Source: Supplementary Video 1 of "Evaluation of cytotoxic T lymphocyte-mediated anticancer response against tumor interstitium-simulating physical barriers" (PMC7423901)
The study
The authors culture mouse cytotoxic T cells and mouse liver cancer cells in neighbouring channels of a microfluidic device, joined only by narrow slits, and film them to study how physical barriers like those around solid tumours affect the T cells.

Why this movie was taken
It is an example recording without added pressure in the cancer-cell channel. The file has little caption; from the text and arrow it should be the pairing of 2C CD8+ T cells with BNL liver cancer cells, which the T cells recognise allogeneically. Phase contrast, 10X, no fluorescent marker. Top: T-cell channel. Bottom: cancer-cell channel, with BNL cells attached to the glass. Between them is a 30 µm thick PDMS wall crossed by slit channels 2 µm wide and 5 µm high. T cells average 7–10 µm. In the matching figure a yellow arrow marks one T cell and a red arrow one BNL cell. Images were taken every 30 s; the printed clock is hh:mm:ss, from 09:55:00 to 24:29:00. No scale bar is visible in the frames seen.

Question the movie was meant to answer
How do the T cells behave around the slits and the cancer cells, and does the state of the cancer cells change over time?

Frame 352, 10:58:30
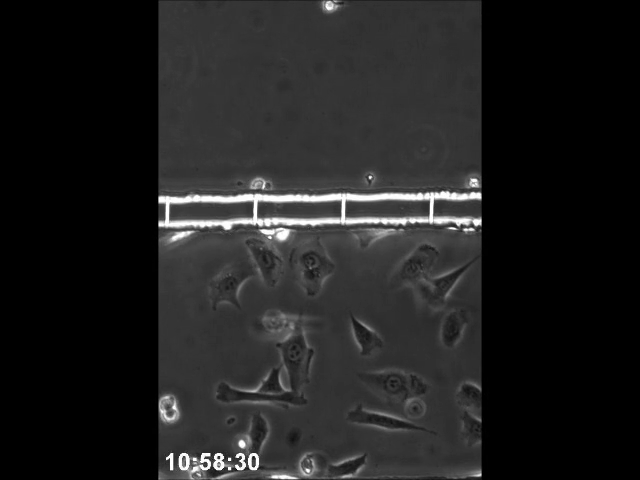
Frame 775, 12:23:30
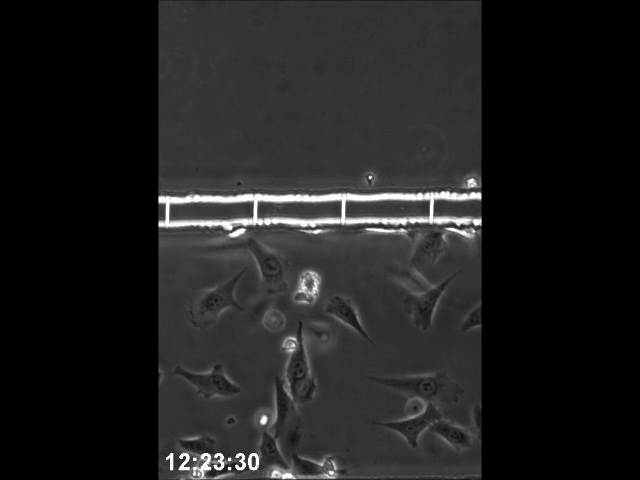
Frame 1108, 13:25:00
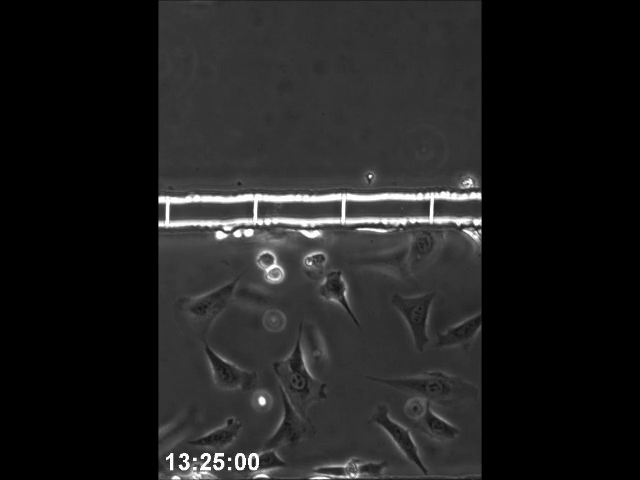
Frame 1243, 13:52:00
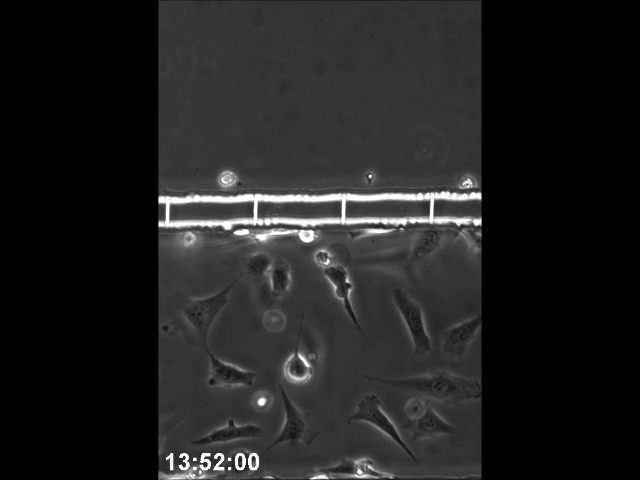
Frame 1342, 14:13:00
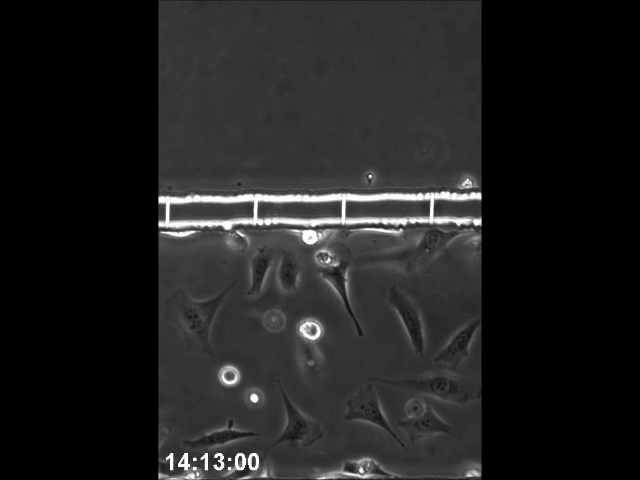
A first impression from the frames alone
Contact-to-collapse time seems to shorten over one T cell's successive kills. Seen, using the note times: about 120 min for target one (10:24 to 12:23), about 117 min for target two (12:56 to 14:53), about 60 min to rounding for target three (15:42 to 16:38), and about 25 min for the wall-anchored cell (overlap at 19:41, collapse by 20:06). Inference: the T cell may become a faster killer through repeated stimulation, or later targets may already be weakened by soluble factors or earlier hits. The usual expectation would be exhaustion of a serial killer, so the direction is notable. There are only four events, and the identity at the fourth is uncertain because the T cell is partly hidden along the wall. After the division, the two daughters take about 95 and 75 min on their shared target, so the speed is not kept.

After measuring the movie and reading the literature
T cell's apparent speeding-up is not established
One killer T cell attacked four liver cancer cells in a row, and although the last two deaths look quicker, one of those two intervals doubles if an earlier touch is counted and the other is partly hidden at the wall, so a faster killer is not shown.

Four events in one movie cannot show that a T cell becomes a faster killer, and on checking only two of the four intervals stand as stated. The tests that would settle it (many labelled T cells, fresh targets, a death reporter, targets without T cells) cannot be run on these recordings.

The movie follows one T cell that squeezed through a slit and attacked a series of BNL liver cancer cells. It touches target 1 at about 10:22-10:24 and the cell collapses by 12:23:30. It reaches target 2 at about 12:55 and that cell collapses by 14:54:30. Both take about two hours, so one kill brought no speed-up.

Target 3 is ambiguous. Counted from 15:42:30, rounding at 16:35-16:38:30 takes about 55 min. But the same T cell had reached towards target 3 at 14:25:30 and lay against it at 14:37-14:40 before returning to target 2. From that touch the interval is again about two hours. Targets 1 and 2 blebbed violently; target 3 rounded smoothly. Target 3 is also one of two daughters of a division. Its sister, on which I saw no T cell in the frames viewed, was round by 16:01:30-16:03:30 and dark by 16:24-16:33, before target 3 rounded. It is a single sister, so this raises another cause of death without proving one.

Target 4 is the best evidence for the first reader: it is short however contact is timed. The marked cell reaches it between 19:24 and 19:31, earlier than the 19:41 first noted, and collapse comes by 20:04, so 33-40 min, or 23 min from clear overlap. Around 19:00 the T cell merges with other bright bodies on the wall, and another bright cell had sat at the target's stalk. The authors' circles support the identity but do not prove it.

What is seen: two equal kills, one ambiguous death and one quick, partly hidden death. What is untested: why any of them died, and whether the T cell changed. Earlier touches or failing targets fit at least as well.

The paper reports the first kill as about 2 h, pools BNL killing time as 80.5 ± 33.9 min and warns of small numbers; I found no analysis by kill order. The other two movies cannot test it. A published study of 43 serial killers measured this directly and found no acceleration over consecutive kills, while earlier hits on the same target did speed its death. I score it low.

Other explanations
1. Later targets were weakened or had been hit before (about 40% as a contributor; compatible with the best explanation). For: sister's death, early touch on target 3, a bright round cell earlier at target 4's stalk; earlier hits speed apoptosis in another system (PMC8410835). Against: no damage marker here; about 60 min separate the first touch and re-engagement, longer than the 50 min decay window in that paper's abstract; the bright cell may not be a live T cell.
2. The T cell is primed by repeated killing (about 7%). For: re-engagement order 120, 119, about 55, 23-40 min. Against: no change from kill 1 to kill 2; target 3 is ambiguous; the first reader's daughter times (75-95 min, not re-measured) lose the speed; a study of 43 CTLs found no acceleration.
3. Another T cell killed target 4 (about 25%). For: several bright bodies share the wall at frames 2769-2913. Against: the authors circle one body at 19:05 and mark the site again at 19:58.
4. Movie artefact from held frames or drift (under 2%). Against: printed clock used and drift at most 0.6 px.

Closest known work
Nearest: PMC8410835 (opened). Same question, asked with 43 OT1 CTLs over consecutive kills: lag to apoptosis was neither compromised nor accelerated, about one kill every 2 h (lag 1.8 ± 1.5 h), and kinetic priming is excluded by the authors. Targets with two or more earlier hits died faster. Different: engineered OVA targets, 3D culture, many cells. Left as new here: nothing established; one four-event case whose trend is not secure.
PMC7386628 (opened): models late, bursty killing by multiple hits and discusses a microwell study in which a subset of CTLs kills more after 8-10 h. Different: kills per hour, not contact-to-death time.
PMC9388638 (search listing only; cites Prager 2019 on NK cells switching death pathway in serial killing): not opened, a lead only.

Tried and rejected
Held frames as the cause: rejected, the clock was read directly. Stage drift: rejected, at most 0.6 px in sampled frames. Automatic collapse detection by frame difference finds the visible collapses of targets 1, 2 and 4 but fails for target 3, where its peak (frames 2097-2105) comes after rounding, and for the sister, where its top values (frames 1921-1985) come after rounding at 1889-1897; both were scored by eye. Repeat in other movies: not possible. The daughters' 95 and 75 min were not re-measured; I saw only the division at 20:50:30 and the authors' marks on both daughters at 22:20. A count of BNL deaths without T-cell contact across the field was not made, so the background death rate is unknown beyond the one sister cell.

